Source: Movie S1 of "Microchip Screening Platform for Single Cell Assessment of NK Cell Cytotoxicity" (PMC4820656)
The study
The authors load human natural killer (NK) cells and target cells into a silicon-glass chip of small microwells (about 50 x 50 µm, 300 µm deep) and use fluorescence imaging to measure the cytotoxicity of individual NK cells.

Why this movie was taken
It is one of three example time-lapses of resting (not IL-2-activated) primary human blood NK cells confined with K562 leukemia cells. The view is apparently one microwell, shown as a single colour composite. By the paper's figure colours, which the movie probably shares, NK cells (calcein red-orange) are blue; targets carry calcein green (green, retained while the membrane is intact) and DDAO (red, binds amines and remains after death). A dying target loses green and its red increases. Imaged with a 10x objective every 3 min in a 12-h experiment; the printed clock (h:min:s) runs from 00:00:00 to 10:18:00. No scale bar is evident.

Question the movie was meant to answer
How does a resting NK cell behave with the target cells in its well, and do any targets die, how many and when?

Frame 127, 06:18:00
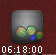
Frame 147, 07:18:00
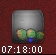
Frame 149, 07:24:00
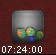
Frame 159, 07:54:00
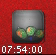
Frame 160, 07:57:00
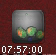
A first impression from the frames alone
The NK cell, not a target, empties of calcein over about 25 minutes. Seen: the NK signal is compact and bright at 7:24, weaker from about 7:36 to 7:39, a faint remnant at 7:54 to 7:57, and about a seventh of its 7:24 level by 8:00, while all three targets keep calcein. Known: calcein loss usually means a leaky membrane, but leukocytes can also export calcein-type dyes. Inference: the NK cell dies after hours of contact without killing. Possible causes are limited survival, light stress, activation-induced death, or damage from its own granules. Perforin-type hits on targets in another well emptied cells between two 3-min views, so this slower loss suggests a smaller or later membrane failure, or export.

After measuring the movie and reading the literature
A non-killing NK cell loses its dye
In one well, a natural killer cell that stayed beside leukemia cells for hours and killed none slowed, rounded up, and then lost most of its live-cell dye within about half an hour, which most likely means that this killer cell died, though no test for death was made.

No death dye, efflux inhibitor, z-stack or target-free NK cell is available, so death of this cell is inferred and its cause is untested. The count is one cell: 1 of 1 here, 1 of 3 NK cells in the paper's three movies.

The first reader's observation holds. This well is the authors' example of an NK cell that kills no target. The cell crawls, elongated, for about 3.5 h, then slows and rounds up; from about 1 h it lies close to a K562 cell in 85-100% of frames. Its dye is nearly steady until 07:30, then falls to 46% at 07:48, 25% at 07:54 and 14% at 08:00. The half-life drops from about 10 h to about 9 min. It does not recover above about 10-15% in the remaining 2 h, although what is left is close to noise after about 08:25. The targets keep their dye.

Blurring the cell's earlier image to the final peak more than doubles its width, whereas the real spot keeps its size, so plain defocus fails. Bright background frames elsewhere do not change the signal. Some results point the other way. The signal dips and recovers when an NK cell overlaps a target, and in movie 2. Background is raised for three frames of the fade, sharpness is about 7% lower afterwards, and the cell moves slightly off its target. A cell leaving a thin confocal section is therefore not fully excluded, and this laboratory has seen cells on the walls go out of focus.

I judge NK-cell death about 75% likely. The slow pace needs no special mechanism: slow calcein leakage from dying cells is described for such wells. The long arrest is not itself a sign of death, since resting NK cells commonly pause for hours. Spontaneous death, light, activation and self-damage cannot be separated.

The other movies do not repeat it: movie 2 ends too early, and movie 3 dims slowly under confounding red signal.

The paper partly anticipates this. It uses NK calcein as a live marker, notes late NK dimming, and scores wells with '≤1 live NK cell at later time points'. In what I read it does not show or time NK death. The nearest opened work already reports NK death in single-cell time-lapse, and another about 15% Annexin V-positive NK cells after 16 h. What remains is one timed curve, and a caution that effector survival should be scored beside kill number.

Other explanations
1. Cell leaves the focal plane or climbs the wall, about 12%. For: the same laboratory saw some cells explore the walls and go 'momentarily out of focus'; the cell is near the lower wall; sharpness is slightly lower and background raised in part of the fade. Against: no broadening, little movement before, no return in over 2 h. The blur test models plain defocus only; a thin confocal section could dim with less blur.
2. Dye export by a living cell, about 8%. For: transporters affecting calcein-type dyes exist (abstracts only). Against: sudden onset after 7.5 h of near-stable signal. Untested: no inhibitor.
3. Bleaching, under 2%. Against: break in slope, and targets do not share it.
4. Exposure or display artefact, under 2%. Against: no correlation with background, targets stable. Display clipping may exaggerate the last few per cent.
5. Hiding under or inside a target, or leaving the well, about 2%. For: overlap with a target causes reversible dips. Against: it fades while visible beside the target.

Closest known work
Nearest, opened: PMC3991275 (abstract): single-cell time-lapse of human NK cells, with activation-induced NK death raised by an engineered antibody and independent of serial killing. Same: effector death seen singly. Differs: antibody setting. What is left as new here is only the minute-scale dye-loss curve of one resting, non-killing NK cell.
PMC1828617 (passages): about 15% of IL-2-activated NK cells Annexin V-positive after 16 h with 221 targets, partly a conjugate artefact. Differs: bulk endpoint, activated cells.
PMC8330931 (passages): says fewer than 5% of NK cells undergo autolysis in target engagement. Differs: lipid-treated cells, bulk.
PMC2980494 (passages): fast and slow calcein loss in dying cells in such wells; cells lost from focus on walls. Differs: not NK effectors.
PMC3945532 (passages): resting NK cells have arrest periods of mean 272 min, so stopping alone is not death.
PMC3464457 (passages): slope of calcein loss taken as rate of death.
PMC5562680 (passages): nothing found on NK loss.
PMC4288473, PMC3990296 (not opened, abstracts): fate of single CAR T cells in nanowells.

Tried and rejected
Plain defocus, by blurring the real cell: rejected. Background flashes and repeated frames: rejected. Bleaching: rejected. NK body in transmitted light: unresolved, uninformative. Large steps after 9 h: centroid noise on a near-empty signal. Movie 3 as a repeat: slower and confounded. Calling the late remnant static: withdrawn, since it is close to noise after about frame 169.

